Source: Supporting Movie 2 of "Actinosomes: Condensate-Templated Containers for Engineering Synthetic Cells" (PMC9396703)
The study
The authors work in a cell-free system with no living cells. They mix the positively charged polypeptide polylysine with purified rabbit muscle actin, then add the nucleotides ATP and GTP, which makes droplets (condensates, or coacervates) with actin on their surface. They then add a hypertonic buffer containing magnesium and potassium chloride, which triggers actin polymerization, and vary the share of GTP in the total nucleotide (R = GTP/(GTP + ATP), total 5.4 mM).

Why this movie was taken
It belongs to the series comparing different R values, and shows an intermediate one (about 0.7 to 0.8; the exact value for this movie is not stated). Green is taken to be FITC-labelled polylysine; the actin is not shown in a separate colour. Single panel, apparently epifluorescence with a 100x objective. The printed clock runs from 0.0 to 21.8 s, about 0.2 s per frame. Scale bar 3 µm. The moment of buffer addition relative to the first frame is not stated.

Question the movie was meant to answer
Does the distribution of polylysine, or the shape of the droplets, change over time at this nucleotide ratio, and if so how?

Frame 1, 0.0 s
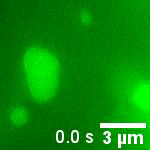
Polylysine, a polycation, condenses with the polyanionic nucleotides ATP and GTP into dense, polylysine-rich liquid droplets, held together mainly by charge pairing. Actin, which is also negatively charged, gathers at their surface. Magnesium and potassium salt does two things at once: it drives actin to polymerize into filaments, and it screens the charges that hold the condensate together while drawing water out osmotically. The GTP share probably matters because actin hydrolyses ATP as it polymerizes (PMC9646518), and ADP holds lysine-rich condensates together less well than ATP (PMC8217494). The study treats ATP hydrolysis as important for dissolving the droplet, and nucleotide supplied as GTP should be spent less readily. Guanine may also stack more strongly, making GTP-rich droplets more cohesive. The experiment asks whether, at this intermediate ratio, the droplet stays put, deforms or redistributes its polylysine.

At the start the polylysine fills the main droplet almost evenly, with no clear cavity or bright rim, so it is still a single condensed phase at this resolution. The droplet is not round: it measures about 2.3 by 3.4 µm and tapers at one end, whereas the small neighbour beside that end is nearly spherical. Surface tension should round a free liquid drop, so something opposes it, perhaps a polymerizing actin shell, adhesion to the glass or a recent fusion. Actin is unlabelled here, so the frame cannot decide between these.

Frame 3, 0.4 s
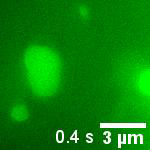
The droplets are being carried by the surrounding fluid, and the main condensate is not yet measurably rounding. All four bodies shift the same way but by different amounts: the main droplet and its small neighbour move about 0.2 to 0.3 µm, while the bright droplet across the field moves nearly 1 µm or more. The shared direction suggests flow, perhaps left over from adding the buffer, with Brownian motion on top. The unequal speeds probably reflect different heights above the glass. Because the main droplet moves, firm adhesion is now a less likely cause of its odd shape.

Its long axis stays about 3.4 µm within edge uncertainty, although its tapered end looks blunter. Surface tension relaxing a liquid drop could blunt the end, but so could tilting or a small focus change, since its edges are also softer. Polylysine stays evenly spread, with no cavity or rim, so there is no sign yet of internal redistribution.

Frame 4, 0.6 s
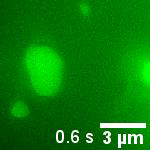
The droplets keep riding the flow, but the main condensate is not relaxing toward a sphere. The bright droplet moves about 0.7 µm further out of the field in 0.2 s, while the small bodies shift about 0.2 µm and the main droplet slightly less. This repeats the earlier direction and ranking of speeds, which favours flow over purely random Brownian motion.

The main droplet stays about 3.4 µm long, and its tapered end looks as narrow as before or narrower, so the blunting I read at 0.4 s as possible rounding was more likely tilt or focus. Its small neighbour also looks less round, with one side drawn to a blunt point, though it is near the resolution limit. Known coacervates of this size can take milliseconds to seconds to round, so a viscous, GTP-rich interior or an unseen actin shell could each be preserving the shape. Polylysine remains evenly spread, with no cavity or rim.

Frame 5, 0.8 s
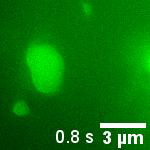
The main condensate keeps its elongated, tapered form while the flow carries it about 0.2 µm, still about 3.3 µm long. Rounding is therefore not measurable over this 0.2 s step, which fits the earlier suggestion of a viscous interior or a resisting surface. Its flank facing the small neighbour now looks slightly concave where it was nearly straight. If that persists, it matters: simple surface tension should flatten an inward curve in a free drop, so it would point to a stiff or unevenly tense surface, possibly an actin shell, or to incomplete fusion of two drops. One frame of soft edges cannot establish this.

Polylysine remains evenly spread inside, with no cavity or rim. The bright droplet has almost left the field, moving about 0.7 µm again, so the dimming near it reflects its departing out-of-focus glow rather than loss of polylysine from solution.

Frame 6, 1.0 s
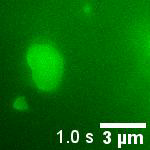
The main condensate keeps an inward bend in its flank facing the small neighbour, and the bend is now slightly sharper, so a wider and a narrower lobe can be told apart. Because it has lasted 0.2 s, the concavity is less likely to be soft-edge noise. Surface tension alone should fill it, so something probably resists: a stiff or uneven surface, perhaps unlabelled actin, or two drops fusing slowly through a viscous interior. The small neighbour also stays angular, which weakly favours resistance shared by both bodies, though it is near the resolution limit.

The neighbour moves about 0.3 µm while the main droplet's centre moves less than 0.1 µm and the body at the far edge hardly moves. I leaned too heavily on flow earlier; Brownian motion can explain steps this size for micrometre-sized drops. Polylysine shows no cavity or rim, and the general dimming, shared by the background, gives no clear evidence of its release.

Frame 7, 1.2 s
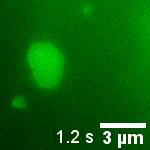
The main condensate is getting shorter without rounding, and it may have begun to lose polylysine. Its long axis is about 3.2 µm, against 3.4 µm at 0.8 s, while its width stays near 2.35 µm. Surface tension rounding a drop at constant volume should thicken it as it shortens. The total polylysine signal above the local background is also about a tenth lower than at 0.8 s, which tilting or mild defocus should leave almost unchanged, although the bright droplet's moving out-of-focus glow makes so small a change uncertain. The inward bend is shallower than at 1.0 s, leaving the flank nearly straight with a faint kink; that weakens the case for a rigid shell without excluding a yielding actin layer.

The small neighbour stays angular while moving about 0.15 µm, and its total polylysine signal falls by about a fifth over the same 0.4 s. Loss therefore appears in both bodies. Polylysine remains evenly spread inside the main droplet, with no cavity or rim. The background dims again as the bright droplet's out-of-focus glow recedes, so the background alone says nothing about polylysine loss.

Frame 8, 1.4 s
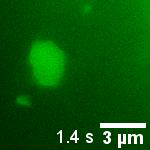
The main condensate keeps shortening without widening while its total polylysine signal falls, so loss of condensed material now explains it better than rounding or tilting. Its long axis is about 3.1 µm and its width about 2.35 µm, no more than at the start. Its polylysine stands as far above the surroundings as before, yet the total is about a sixth below that at 0.8 s. A tilted drop would keep its total and look brighter through its greater depth, and simple water loss would concentrate what remains; neither is seen. Salt screening the charge pairing could release polylysine from the margin, and so could ATP hydrolysis by polymerizing actin, which is unlabelled. The kink in its flank persists faintly, still compatible with incomplete fusion or a resisting surface.

The small neighbour moves about 0.3 µm, looks flatter and has lost more than a third of its total signal since 0.8 s, proportionally more than the main droplet. Its larger surface for its volume would favour faster loss, though it may also be tumbling. The main droplet moves only about 0.15 µm, and its polylysine still shows no cavity or rim.

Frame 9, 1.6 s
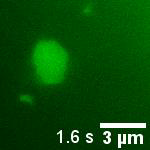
The main condensate continues to lose polylysine while its interior stays equally rich, as a uniform drop dissolving from its margin would. Its long axis falls from about 3.1 to 3.0 µm with its width near 2.35 µm, and its total signal is now about a fifth below that at 0.8 s. Osmotic water loss from a uniform drop should narrow it and concentrate its polylysine, so it fits poorly as the sole cause. Tilting should deepen the polylysine along the light path and brighten the drop, which is not seen. The unequal shortening suggests faster loss at the tapered end, where the surface is large for the volume, with some reshaping or turning still possible.

The narrower end looks slightly dimmer than the wider end, probably because it is thinner; there is still no cavity or rim. The faint flank kink persists.

The main droplet and its neighbour move roughly together, about 0.2 µm, while the far small body moves differently. Local flow or Brownian motion could explain this; a physical link is not shown. The neighbour remains flattened and now holds about half the total polylysine signal it had at 0.8 s.

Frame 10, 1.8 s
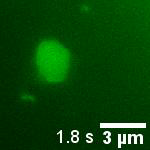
The main condensate is now becoming smaller in both directions, about 2.9 by 2.3 µm against 3.0 by 2.35 µm, while its polylysine stays as concentrated as before. Its interior stands equally far above the surroundings, so fading cannot be pulling the edge in, and simple water loss should have raised the concentration. Loss of condensed material at the margin fits better. The flank kink near the neighbour has nearly gone, while the opposite side of the wider end looks straighter, with a blunt shoulder. A shifting kink fits a turning irregular body, or a margin that dissolves unevenly, better than a fixed fusion neck. Polylysine still shows no cavity or rim.

The neighbour now appears as a thin streak about 0.9 µm long, near the resolution limit in thickness, and keeps only about two fifths of its total signal at 0.8 s. It moved only about 0.15 µm, too little for simple motion blur to explain that length, so it is probably a flattened or elongated remnant that has lost much of its polylysine. Polylysine is known to bundle actin filaments (PMC3506534), so a polylysine-coated bundle is one possibility, but unlabelled actin leaves this a guess.

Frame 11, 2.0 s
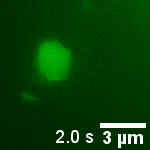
The main condensate keeps shrinking without becoming round: it now measures about 2.75 by 2.15 µm, against 2.9 by 2.3 µm, and its total polylysine signal is more than a quarter below that at 0.8 s. Its interior does not brighten, so water leaving under osmotic stress cannot be the whole cause; material is probably leaving the margin as salt screens its charges, or as polymerizing actin spends its ATP. A broader haze around it could be defocus or polylysine just released. The shoulder on the side away from the neighbour is now a shallow inward bend, which a free liquid drop should smooth out, so a resisting surface or a gel-like interior remains likely. The squared narrow end follows compression blocks, so I would not read it as real flattening. Polylysine still shows no cavity or rim.

The streak keeps its length and nearly its direction, moving only about 0.1 µm, which supports a truly elongated body. Its total signal is down to about a third of that at 0.8 s, and the far small body has lost a similar share. Both are therefore probably losing polylysine ahead of the larger condensate, rather than simply leaving focus.

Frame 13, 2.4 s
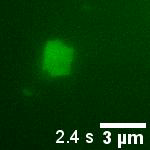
The main condensate keeps losing size and has now started to lose polylysine from its interior as well. Its outline falls from about 2.75 by 2.15 µm to 2.5 by 2.0 µm, and its total signal is about 40% below that at 0.8 s. Until 2.0 s the interior kept its strength while the margin receded; now the interior itself is about a tenth weaker, and the centre's usual lead over the thinner margin is narrowing. Water loss alone should do the opposite, so net release is likely, through salt screening, ATP hydrolysis or both. Released polylysine would dilute within a fraction of a second, so the darker background does not argue against this.

The inward bend on the side away from the neighbour persists and travels with the body, which moves about 0.3 µm. Its persistence for 0.4 s favours a resisting surface or gel-like interior, with unlabelled actin one possible cause. There is still no cavity or rim.

The streak-like neighbour shortens to about 0.6 µm and keeps less than a fifth of its total signal at 0.8 s, and the far small body about as little. It moves in a somewhat different direction from the main condensate, arguing against a rigid link.

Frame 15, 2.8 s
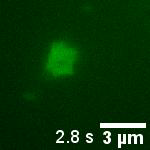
The main condensate is beginning to empty from within as its apparent shrinkage slows. Its outline is about 2.4 by 1.9 µm, close to 2.5 by 2.0 µm, yet its total polylysine signal has fallen to about half of that at 0.8 s. The centre weakens faster than the margin, so the two are now about equal, where a filled drop should look stronger in its thicker middle. A faint poorer patch has appeared in the half nearer the neighbour; it is too weak to call a cavity, and there is no bright rim. Mild defocus would not remove half the total, so real release is favoured.

The inward bend on the side away from the neighbour has become more step-like. Visible since 2.0 s, it strengthens the case for a gel-like interior or resisting surface, perhaps unlabelled actin, although compression may exaggerate its corners.

The neighbour spreads into a dim smear about 0.9 µm long, but its total signal has levelled off since 2.4 s, as has that of the far small body. Both seem to have lost most of their polylysine and kept a remnant that resists further dissolution. The main condensate and neighbour again move in different directions, so no rigid link is apparent.

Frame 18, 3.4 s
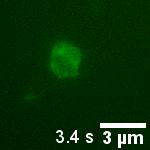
The main condensate has begun to hollow, leaving a polylysine-poor region in the half nearer the neighbour. The faint patch I would not call a cavity at 2.8 s was probably its first sign: it becomes clear by 3.2 s and broader by 3.4 s, with a weak brighter margin around part of it and the strongest signal at the far end. Core and margin both weaken by about a quarter in these 0.6 s, so net loss explains more than movement of polylysine toward surface actin. Defocus or bleaching could dim the whole drop but would not readily create this persistent pattern, and the neighbour's signal does not fall. The core probably dissolves as its charge pairing weakens, through salt, loss of ATP to actin or both, or opens into a dilute vacuole. A locally thinner drop remains possible in epifluorescence.

Apparent shrinkage has stopped, at about 2.5 by 2.0 µm. The step-like bend lasts to 3.2 s, then largely fills by 3.4 s, leaving one blunt corner. That weakens the case for a rigid surface and favours a yielding one, although turning could also hide the bend.

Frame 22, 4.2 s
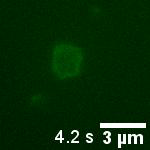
The main condensate is hollowing fast: its polylysine-poor region now spans the centre instead of one half, surrounded by a faint, uneven rim, and its total polylysine signal halves in 0.8 s. The bright end present at 3.4 s fades by 3.8 s, and the rim is left standing out because it dims less than the interior, not because it brightens. That weakens the idea of polylysine simply moving to the surface. Net loss is more likely, as the core dissolves or opens into a dilute vacuole; salt screening and ATP hydrolysis by actin could each weaken its polylysine-nucleotide pairing. Bleaching cannot be the main cause, because the neighbour in the same light keeps its total signal.

The outline stays near 2.5 by 2.1 µm as the signal falls, so the body empties without collapsing. Its squarish, cornered contour suggests that a surface layer now bears the shape, possibly polylysine bound to polymerized actin, which is unlabelled. A surface resisting rounding, which I discounted at 3.4 s, regains support.

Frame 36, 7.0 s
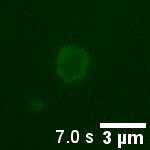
The main condensate has settled into a hollow-looking body whose remaining polylysine sits mostly in a thin peripheral shell. The rapid loss ends by about 4.6 s; the rim then holds nearly steady while the centre weakens only slightly, leaving less than a fifth of the total signal of 0.8 s. Such a near-plateau under the same illumination means bleaching is slow here and cannot explain the earlier fall. The rim is more continuous than at 4.2 s and now encircles a broad, dimmer centre. The pattern lasts through almost 3 s of drifting and shape change, so a vacuole or dissolved core is now more likely than chance thinning or defocus. The centre still exceeds the background, but epifluorescence also collects light from the shell above and below, so the lumen could hold very little polylysine.

The outline is about 2.5 by 2.2 µm, so opening of the core has not brought collapse. Its square corners soften, while a blunt shoulder on the side away from the neighbour persists. This suggests a coat that yields slowly yet resists full rounding. In a companion two-colour focus series of a similar hollow body, polylysine and actin mark the same shell, so polylysine bound to actin is a plausible coat here too, though unlabelled.

The neighbour stays dim and changes shape, too small to show whether it hollows. The far small body, already depleted, is lost from view by 6.0 s.

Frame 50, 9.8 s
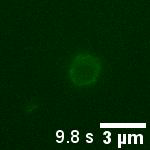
The main condensate now persists as a hollow, flexible-looking shell, and its emptying has essentially stopped. Rim and centre stay at almost the same level above background as at 7.0 s, the rim about one and a half times the centre, so the lumen neither empties further nor refills. Because the whole shell scarcely fades over these 2.8 s, bleaching is negligible on this scale, and the remaining polylysine seems held in a layer that resists dissolution.

The outline narrows slightly, from about 2.5 by 2.2 to 2.4 by 2.1 µm. My 7.0 s note read the softened corners as slow yielding too early: angular, polygon-like contours persist to 9.4 s and look rounder only at 9.8 s. Tumbling may alternately expose and hide flat faces, or a stiff coat may be flexing; polylysine bound to unlabelled actin remains a plausible guess.

The neighbour is a slender streak from about 8.4 s and its long axis swings around while it drifts away from the main condensate. This supports a freely tumbling elongated body, with no visible link between them.

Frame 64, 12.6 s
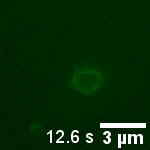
The shell keeps its polylysine-poor centre but loses its near-round outline, consistent with a hollow, flattened body turning in the fluid. Its long dimension stays about 2.4 µm while the narrow one falls from about 2.1 to 1.9 µm, mostly between 10.6 and 12.4 s, leaving one side nearly flat and the other bowed. The rounder look at 9.8 s was therefore not lasting relaxation. Tumbling explains this most simply, but partial buckling of a thin coat around a soft core is possible. Either way, a liquid film would not hold a flat face, which again favours a stiff layer, perhaps polylysine on unlabelled actin filaments.

The rim blurs around 11.2 s and sharpens again by 12.2 s, so brief changes in rim-to-centre contrast partly reflect focus or orientation, and no further emptying is established. The neighbour nearly vanishes, then reappears as a compact spot, so it had not dissolved. Both bodies drift the same way, by about 0.7 and 1.2 µm, probably through weak flow.

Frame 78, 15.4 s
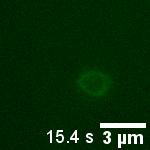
The hollow body seems to have reached a slowly changing stage: its coat keeps changing outline while the polylysine-poor centre neither clearly empties further nor refills. The flat face seen at 12.6 s is gone by about 13.6 s; the outline becomes wedge-like at 14.4 s, then an oval with blunt corners by 15.4 s. Its size stays near 2.4 by 1.9 µm. Brownian rotation in water should turn a 2 µm body by roughly 20° in 0.4 s, so tumbling of a fixed, irregular shell could produce much of this, though flexing of a soft coat remains possible. The smaller dimension has not recovered its earlier 2.1 µm, leaving partial deflation open.

Rim contrast fluctuates and is softer at the end, probably with focus, and polylysine still marks the periphery. The shell drifts about 0.5 µm, within Brownian range, so my earlier appeal to flow is unnecessary here. The neighbour is lost from view after 13.0 s, through defocus or behind the clock text, which says nothing about dissolution.

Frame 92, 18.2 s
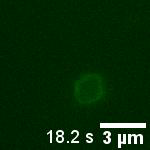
The hollow body keeps its polylysine-marked shell and its overall size, so partial deflation, which I left open at 15.4 s, now looks less likely. The dimension that had narrowed to about 1.9 µm is back near 2.1 µm, and the body is almost as wide as it is long, while its total polylysine signal is unchanged. A coat that had lost volume would not readily recover; an irregular shell turning to show another face would, although elastic flexing could also reverse.

The contour is wedge-like at 15.8 s, nearly round around 16.4 to 16.8 s, then blunt-cornered and squarish by 18.2 s; the sharp notch in one corner is a compression block. Fourteen seconds after the core opened, the shell still has not settled into a sphere, so its coat probably behaves more like a solid than a liquid, with unlabelled actin filaments still only a plausible component. The centre does not refill, and the rim softens and sharpens with focus.

The shell drifts about 0.5 µm, within Brownian range. A small polylysine-bearing body appears away from it at 15.8 to 16.4 s and fades by 17.2 s, probably crossing focus; its identity is uncertain.

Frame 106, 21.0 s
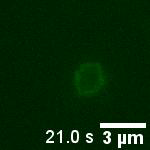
The hollow body stays in the same state: polylysine still marks a thin, nearly continuous shell around a poor centre that does not refill. Its outline grows slightly, from about 2.1 to 2.2 µm across its narrow dimension, giving no sign of collapse or progressive deflation. Rim and centre keep their level above a background that is itself slightly darker, so the apparent dimming shows neither bleaching nor further emptying of the shell.

The contour is a slightly tilted oval from 18.6 to 20.0 s, then looks squarer, with flatter sides, by 21.0 s. Tumbling of an irregular shell could do this, as could flexing of a soft coat. My 18.2 s inference of a solid-like coat leaned too much on corners, because compression can square off so faint a rim; the long failure to settle into a circle is better evidence. Actin filaments could stiffen the shell, but they remain unlabelled.

The shell moves about 0.5 µm, mostly after 20.0 s, within Brownian range.

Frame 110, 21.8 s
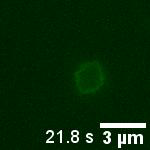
The hollow body does not measurably change in these last 0.8 s. Polylysine still marks a thin, slightly uneven shell, about 2.6 by 2.1 µm at its widest and narrowest, around a poor centre that neither refills nor clearly empties further, and the body shifts only about 0.1 µm. The squarer outline I noted at 21.0 s gives way to a more bevelled one, a change small enough for slight turning, shell flexing or compression.

Over the movie, then, this condensate changes from an evenly filled, elongated drop to a smaller, persistent polylysine shell. It first lost material while its interior stayed rich, then its core opened between about 3 and 4 s, and it ends with roughly a sixth of its early polylysine signal. Weakened polylysine-nucleotide pairing in the core, while a surface layer resists dissolution, probably explains this best. The study points to ATP hydrolysis by actin as the cause, and added salt could act with it; nothing in the frames separates them. Polymerized actin binding polylysine could stabilize the layer, but only an actin label on this body would test it. Bleaching was too slow to account for the loss, though one clearly resolved body cannot establish the behaviour at this nucleotide ratio.

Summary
Polylysine condenses with ATP and GTP by charge pairing, and actin gathers at the droplet surface. The added magnesium and potassium salt screens that pairing, draws out water and drives actin to polymerize, which consumes ATP. At 0.0 s polylysine evenly fills an elongated drop of about 2.3 by 3.4 µm. Until 2.0 s the drop shrinks while its interior stays equally rich, so it is losing condensed material rather than only water. By 2.4 s it has fallen to about 2.5 by 2.0 µm and become irregular, a shape a free liquid drop should not hold, and its total polylysine signal is about 40% below that at 0.8 s. Shrinkage then slows while the interior empties. A polylysine-poor region, faint at 2.8 s, becomes clear by 3.2 to 3.4 s and spans the centre by 4.2 s, as the total halves again in 0.8 s. From about 4.6 s a thin polylysine shell with less than a fifth of the early signal surrounds a dim centre, and it persists almost unchanged in signal to 21.8 s at about 2 to 2.5 µm across, drifting and changing outline without settling into a sphere. Two smaller bodies lose a similar share earlier, by about 2.4 s. Weakened charge pairing, through ATP hydrolysis by actin, salt or both, probably dissolves the core while a resistant surface survives. Polymerized actin binding polylysine could make that surface, but actin is unlabelled here.

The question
Partly. In this condensate both distribution and shape change: polylysine goes from evenly filling the drop (0.0 to 2.4 s) to marking mainly its periphery (3.6 to 4.6 s, still present at 21.8 s), while an elongated drop becomes a smaller, often angular shell. The rim never brightens and most of the total signal disappears, so the frames favour loss over transport to the surface. Bleaching cannot explain it: the shell barely fades afterwards, and the neighbour keeps its signal while the main core empties. Out-of-focus light and possible changes in dye brightness leave the exact amount uncertain, and tumbling confuses the later shape changes. One resolved body, with no exact ratio or time of buffer addition, cannot show what the GTP share does. The frames also cannot separate salt screening from ATP hydrolysis, which the study considers crucial for dissolution.

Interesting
1. The drop became angular (2.0 to 2.8 s) before its core clearly opened. A stiff coat may form first and then hold the shape. A companion two-colour movie of a larger droplet, over minutes, shows actin strengthening at the margin while the outline buckles and polylysine still fills the inside. Confidence is moderate to low, because compression exaggerates corners and that movie may be at another ratio. Two-colour imaging of this transition, with latrunculin to block polymerization, would test it.

2. Shrinkage largely stopped near 2.8 s, about when hollowing began, and the shell then kept both its size and its signal. Dissolution may be halted at an actin-rich margin while small ions, nucleotides and polylysine still cross it. In a companion focus series of a similar hollow body, polylysine and actin coincide in the shell, which fits. Confidence is moderate for the sequence and low for the cause. Actin-free droplets given the same salt should leave no shell if this is right, a non-hydrolysable ATP analogue would separate ATP hydrolysis from salt, and photobleaching recovery would show whether the shell is solid.

3. The two small bodies lost most of their polylysine by about 2.4 s, while the larger drop still held more than half of its own and emptied only by about 4.2 s; the neighbour flattened from nearly round to a streak as it did so. Each then kept a small, steady remnant for as long as it could be followed. Smaller droplets may dissolve sooner because they have more surface for their volume. Confidence is moderate for the order and low for the cause, with only three bodies and different positions in the flow. Timing across many droplet sizes, and electron microscopy of the remnants, would test it.

